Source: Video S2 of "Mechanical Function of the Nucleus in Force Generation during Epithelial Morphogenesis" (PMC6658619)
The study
The authors image dying (apoptotic) cells in the epithelium of the developing Drosophila leg, dissected at the white pupal stage and kept in culture, to ask how cells produce forces along their apico-basal axis and whether the position of the nucleus matters.

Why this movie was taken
It is the control, to be compared with a movie of the same kind in a klarsicht RNAi leg. Green is GC3Ai, a caspase activity reporter that highlights the cytoplasm of apoptotic cells. Red is alpha-catenin tagged with a red fluorescent protein, a component of adherens junctions. In the methods, both are expressed with the apterous-Gal4 driver. Single panel, side (sagittal) view; the apical side appears to be at the top, where the red band lies. The other green objects are not identified in the paper. The printed clock runs from 00:00 to 30:20, apparently minutes:seconds, over 15 frames (about 2 min 10 s apart if evenly spaced). No scale bar is visible.

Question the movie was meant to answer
How do the apoptotic cell, the junction label and the apical surface of the epithelium behave over time in a control leg?

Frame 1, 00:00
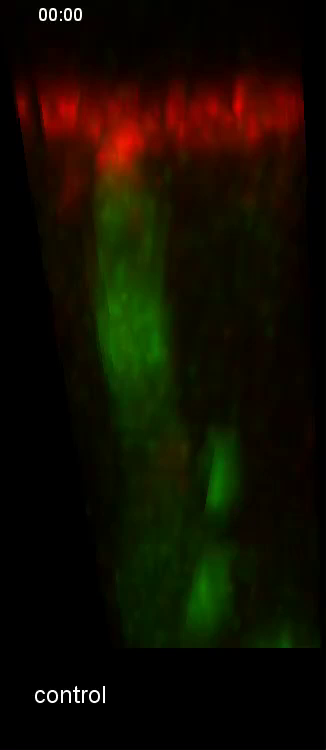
The developing leg epithelium is a sheet of tall columnar cells held together near their apices by adherens junctions, where alpha-catenin couples E-cadherin complexes to actin. A cell that enters apoptosis here need not simply drop out. Earlier work in this leg showed that dying cells, while still attached, assemble an apico-basal actomyosin structure that pulls on the apical surface and helps start folding. Such a pull needs a hold at both ends: junctions apically and some resistance deeper in the cell. The study asks whether the nucleus matters to that force, and Klarsicht, a KASH protein linking the nuclear envelope to the cytoskeleton, is the component removed in the comparison leg. Neither nucleus nor myosin is labelled here.

The dying cell has already activated caspases, since GC3Ai fills a long column of its cytoplasm, yet it remains elongated and reaches the junctional zone. Its apex carries a dense alpha-catenin patch lying just below the neighbours' junction band, so junctional material is probably already being concentrated and drawn basally, although one frame cannot show movement. The apical surface above has no deep fold. The deeper GC3Ai-positive bodies may be apoptotic fragments or other dying cells.

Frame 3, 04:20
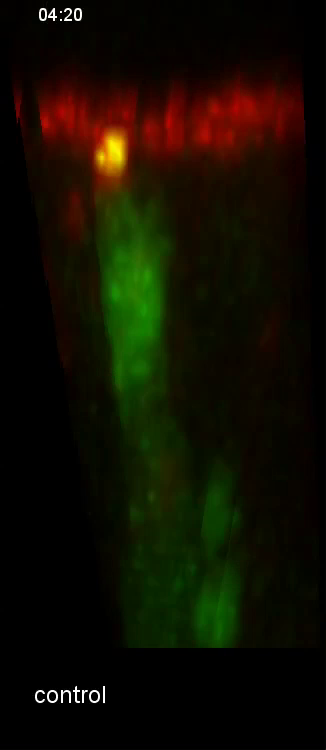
The dying cell is remodelling its apex: caspase-positive material now coincides with the alpha-catenin patch in a compact, intense spot just beneath the neighbours' junctions. The change is abrupt. At 02:10 the patch was still alpha-catenin without obvious GC3Ai, and by 04:20 it has both signals and is narrower, with a dimmer neck separating it from the main GC3Ai column. That is probably too fast for caspase activation and reporter maturation to begin afresh there, so I favour cytoplasm being squeezed into a shrinking apex, or an apical fragment pinching off, though material shifting into the imaged plane could look similar.

The patch has barely descended, so the basal pull I inferred at 00:00 is not yet supported by movement. The neighbours' junction band also stays nearly level, with no clear fold. Deeper down, the cell stays elongated; its GC3Ai distribution shifted at 02:10 and then largely recovered, so it shows no steady shortening.

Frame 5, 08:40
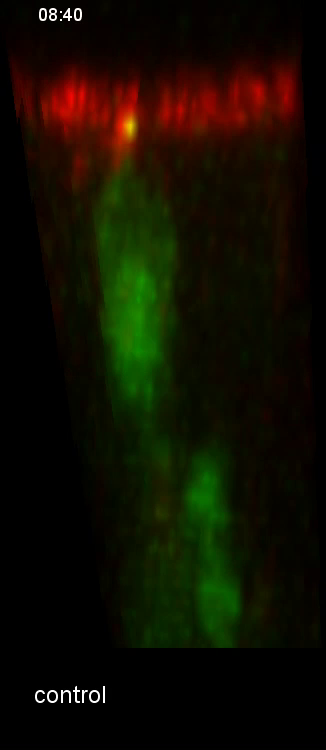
The dying cell keeps its connection to the junctional zone while its apex narrows. The broad alpha-catenin patch, about half as wide as at 00:00, has become a slim stalk running from the neighbours' junction band to the tapering top of the GC3Ai-filled body. Tension along the cell could draw an attached apex out this way, but so could shrinkage of the apex alone. Tension is not shown directly: the patch has not descended and now sits slightly closer to the band, which is itself a little higher, probably through tissue drift, and still unfolded.

The GC3Ai signal in the patch was gone at 06:30 and returned as a much smaller spot by 08:40. This weakens my earlier idea of steady squeezing or an apical fragment pinching off; a mobile bleb or fragment crossing the imaged plane fits better.

Deeper, the cell's brightest cytoplasm stays in the mid-column, and the faint tail below it is about as bright as at 00:00, so the basal part shows no sign of thinning. The separate deep bodies are now linked by a faint bridge, so they may be parts of one cell.

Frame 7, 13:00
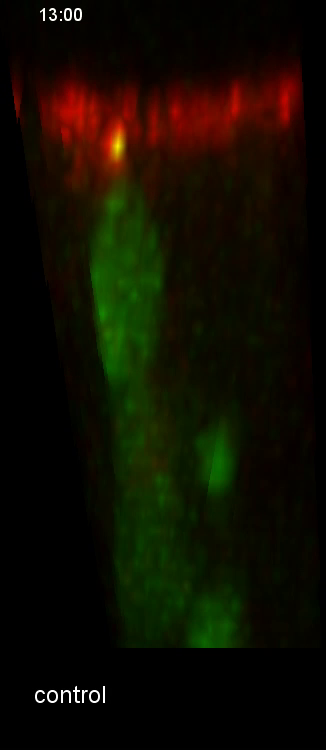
The dying cell's apex has begun to move basally, the first movement here that fits a pull along its long axis. Its alpha-catenin patch kept its level from 06:30 to 10:50, then dropped by 13:00. The neighbours' junction band sank too, but only about a third as far and by a similar amount on both sides of the cell and at its far end. Tissue drift therefore explains part of the drop, and the rest is the apex moving relative to its neighbours. Because the band moved as a whole, it shows no local dip yet. Contraction of an apico-basal actomyosin structure is a probable cause; loosening of the apical attachment could also let the patch sink.

A GC3Ai spot has stayed with the patch since 08:40, which weakens my passing-bleb explanation and favours caspase-positive cytoplasm retained in a constricted apex.

The faint basal column has brightened by roughly 40% since 08:40 while the mid-column signal has fallen and become more even, so caspase-positive cytoplasm may be spreading basally, and there is still no shortening. The deep bodies have lost their bridge and moved apart, making separate fragments or cells more likely.

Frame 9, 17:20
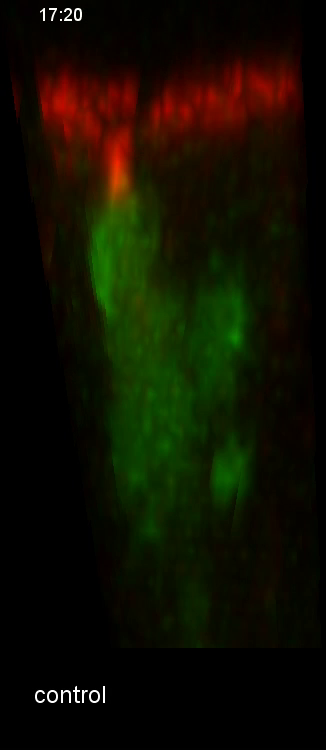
The dying cell now pulls its neighbours down with it, giving the clearest sign of apico-basal force so far. By 15:10 its alpha-catenin patch had dropped about twice as far as in the previous step, and the junction band sloped down to it from both sides in a V while its far ends stayed high. That local dip argues against tissue drift and weakens my loosened-attachment alternative, since a detached apex would sink without dragging neighbours. A short piece of band remained at the old level directly above the V, so the view probably stacks dipped cells with others in front or behind that were not pulled.

The indentation is not held fully. By 17:20 the patch has risen and stretched into a longer stalk, and the band on one side has largely sprung back. About half of the patch's rise is shared by the whole band, so only the rest is recoil. The pull is probably pulsatile or being resisted by the tissue. Partial junction loss on that side is possible, but a straight imaging edge runs beside the apex there and hides the contact.

The GC3Ai spot has nearly left the patch, so stable retention of cytoplasm there now looks wrong. The tip of the GC3Ai column had already faded basally at 15:10 and ends clearly higher at 17:20, while the column is broader midway. Basal shortening therefore begins about when the dip is deepest, although the neighbouring deep bodies also rearrange, so a shift in the imaged plane could contribute.

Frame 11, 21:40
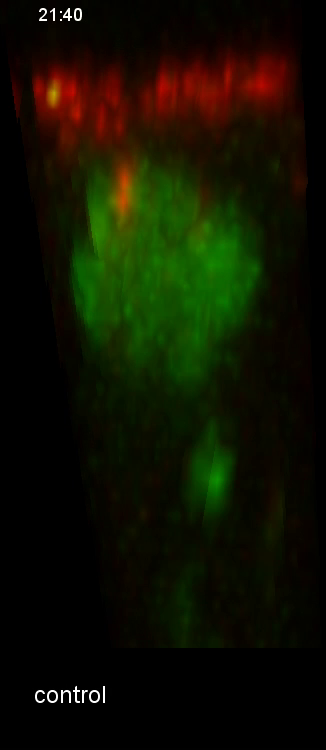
The dying cell appears to be letting go of the apical surface and collapsing into a compact mass, so its pull on the neighbours is probably ending. At 19:30 the alpha-catenin stalk still met the junction band. By 21:40 it is a thin, dimmer remnant, lower down, separated from the band by a gap and flanked by GC3Ai-positive cytoplasm. The cell body moves apically over the same step, so the remnant is being engulfed by the rising mass as well as sinking from the band. The band has flattened on one side and sags only slightly above the remnant, as expected if a tether had been lost, although a faint connection could lie outside the imaged plane.

The GC3Ai column retracts from its basal end in both steps while widening beneath the junctions, supporting the shortening I suspected at 17:20. Loss of basal attachment is a likely cause: in this leg, dying cells are reported to detach first on the basal side, so that fragments form apically (PMC10372408). Cortical rounding or blebbing probably adds to it. The lobe lying beside the column at 17:20 and 19:30 now forms one mass with it, so part of the width may be another cell or fragments. Total GC3Ai signal is also higher than at 17:20, through continued caspase activity or through material entering the view. A small GC3Ai spot appears in the neighbours' band, possibly a fragment, but in this frame only.

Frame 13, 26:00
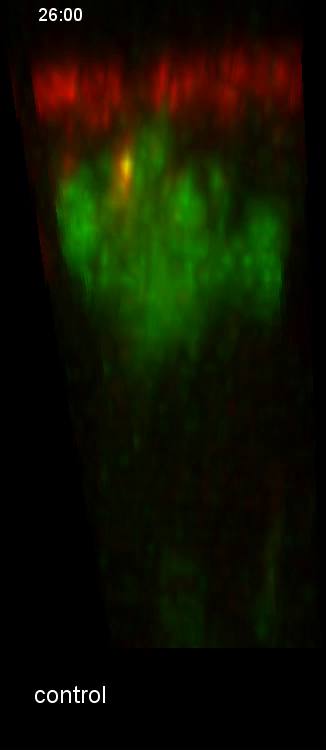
The dying cell is breaking up beneath the junctions, and the pull on its neighbours has relaxed. The junction band is nearly level from 23:50. The alpha-catenin remnant, lowest at 21:40, is closer to the band by 23:50 and stays there, but the whole GC3Ai mass rises by about the same amount in that step. This is therefore mainly the cell body shifting apically with the remnant inside it, and recoil of the apex on its own is not shown.

My 21:40 reading of a lost tether was too firm: at 23:50 a short strand of alpha-catenin again bridges remnant and band, and it fades by 26:00. Some attachment probably outlasted the strong pull. The GC3Ai spot has also returned at the remnant, so caspase-positive cytoplasm remains close to the old apex.

The broad GC3Ai mass separates into lobes. The outer ones spread sideways between neighbours, and a central one pushes up past the remnant to the lower edge of the band. This is expected from apoptotic blebbing and fragmentation, though several dying cells could be mixed here, and one outer lobe is cut by the edge of the imaged volume. The base is slightly higher than at 21:40. The deep body disappears between 23:50 and 26:00, probably too fast for degradation, so it more likely left the imaged plane.

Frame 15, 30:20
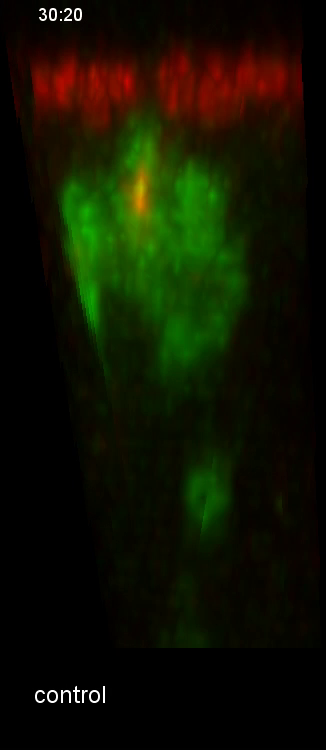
The dying cell remains a lobed mass just beneath the junctions and no longer deforms its neighbours. Its alpha-catenin remnant holds its level until 28:10, then sinks by 30:20, and the whole GC3Ai mass, base included, drops by a similar amount. The neighbours' junction band lowers by less and forms no V, unlike at 15:10. The remnant is therefore probably mechanically uncoupled now, although a weak tether or a shift of the imaged plane remains possible. This drop only undoes part of the rise since 21:40, so exit from the epithelium is not shown. In other recordings of this leg, fragments form apically and later move basally (PMC10372408), and this could be the start of that. The band stays weak above the cell, perhaps where neighbours have not fully sealed the old apex, and a GC3Ai-positive lobe still reaches up past the remnant toward that spot.

Fragmentation continues: one outer lobe has been drawn in or left the plane, while the opposite one appears longer basally, though the edge of the imaged volume cuts it. The deep body is back in the place it held at 23:50, so it was probably out of view at 26:00 and 28:10. It may be a fragment or another dying cell; its ring-like look is unreliable because an imaging seam crosses it.

Overall, this control shows a transient apical pull, then release and breakup, with no lasting fold here.

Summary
Columnar cells in the leg epithelium are joined apically by adherens junctions, so a dying cell that stays attached can transmit force to its neighbours. In earlier work on this leg, that force came from an apico-basal actomyosin structure, which is not labelled here. At 00:00 the cell is caspase-positive but still elongated, with an alpha-catenin patch just beneath the neighbours' junctions. By 08:40 the patch has narrowed to a stalk about half as wide. The patch moves below its neighbours by 13:00 without a local dip, and at 15:10 it draws the junction band into a V. By 17:20 the stalk is stretched and one side of the band has sprung back, suggesting that tension was being resisted or released. The column starts to shorten from its basal end at about the time of the V. At 21:40 it has become a broad mass beneath the junctions, rising around an alpha-catenin remnant that has left the band. A strand briefly reconnects remnant and band at 23:50, when the band is already nearly level. From then on the mass separates into lobes, and remnant and mass shift up and down together. At 30:20 the mass still lies close beneath the junctions, so departure from the epithelium is not shown.

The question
The movie answers this partly. The apoptotic cell stays attached while its apex narrows (00:00 to 08:40), moves basally (13:00), locally deforms the apical surface (15:10 to 17:20), then rounds up and breaks into lobes (21:40 to 30:20). Its alpha-catenin changes from patch to stalk to an isolated remnant. The surface dips transiently and flattens, with no lasting fold in this field. The dip that stays local while the band's far ends remain high supports an apico-basal pull, but force, myosin and the nucleus are not visible. In the paper's klarsicht RNAi movie the apex also narrows, the cell shortens and a similar remnant sinks from the band, yet the band forms no comparable V. The dip, and not apical narrowing or remnant formation, is therefore what separates the two examples. One cell of each kind, the control probably mixed with other caspase-positive bodies, cannot establish the nucleus's role alone.

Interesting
First, alpha-catenin persists as a compact remnant within caspase-positive material from 21:40 to 30:20. In Drosophila embryos alpha-catenin also stays fairly stable early in apoptosis while E-cadherin and Armadillo fall (PMC2657781). The remnant may therefore mark a retracted or internalised apex that no longer adheres. I am fairly sure it persists, but not why. Imaging E-cadherin with a membrane marker would separate these options.

Second, the caspase-positive column shortens mainly from its basal end, beginning about when the dip is deepest. Dying cells in this leg are reported to detach first basally (PMC10372408), and loss of that anchorage might end the pull by removing its counter-hold. However, the klarsicht RNAi cell also shortens without making a V, so shortening alone does not report force. My confidence in the link is low, also because neighbouring bodies join the mass. Single-cell labelling with integrin and myosin reporters, plus laser cuts at different depths, would test the order.

Third, the GC3Ai signal at the apex is not steady: a small bright spot sits on the alpha-catenin patch at 04:20, is absent at 06:30, returns from 08:40 to 15:10, nearly vanishes at 17:20 and reappears from 23:50. Cytoplasm moving in and out of a constricted apex, or a bleb crossing the view, could do this. A similar spot in the neighbours' band at 21:40 means a fragment or detection effect is also possible. I am confident of the flicker but not of its cause. Faster imaging with an inert cytoplasmic label would help. The weak band beside the apex at 08:40 and 17:20 lies along a straight imaging edge, so only the later gap, at 30:20, hints at slow sealing by neighbours.

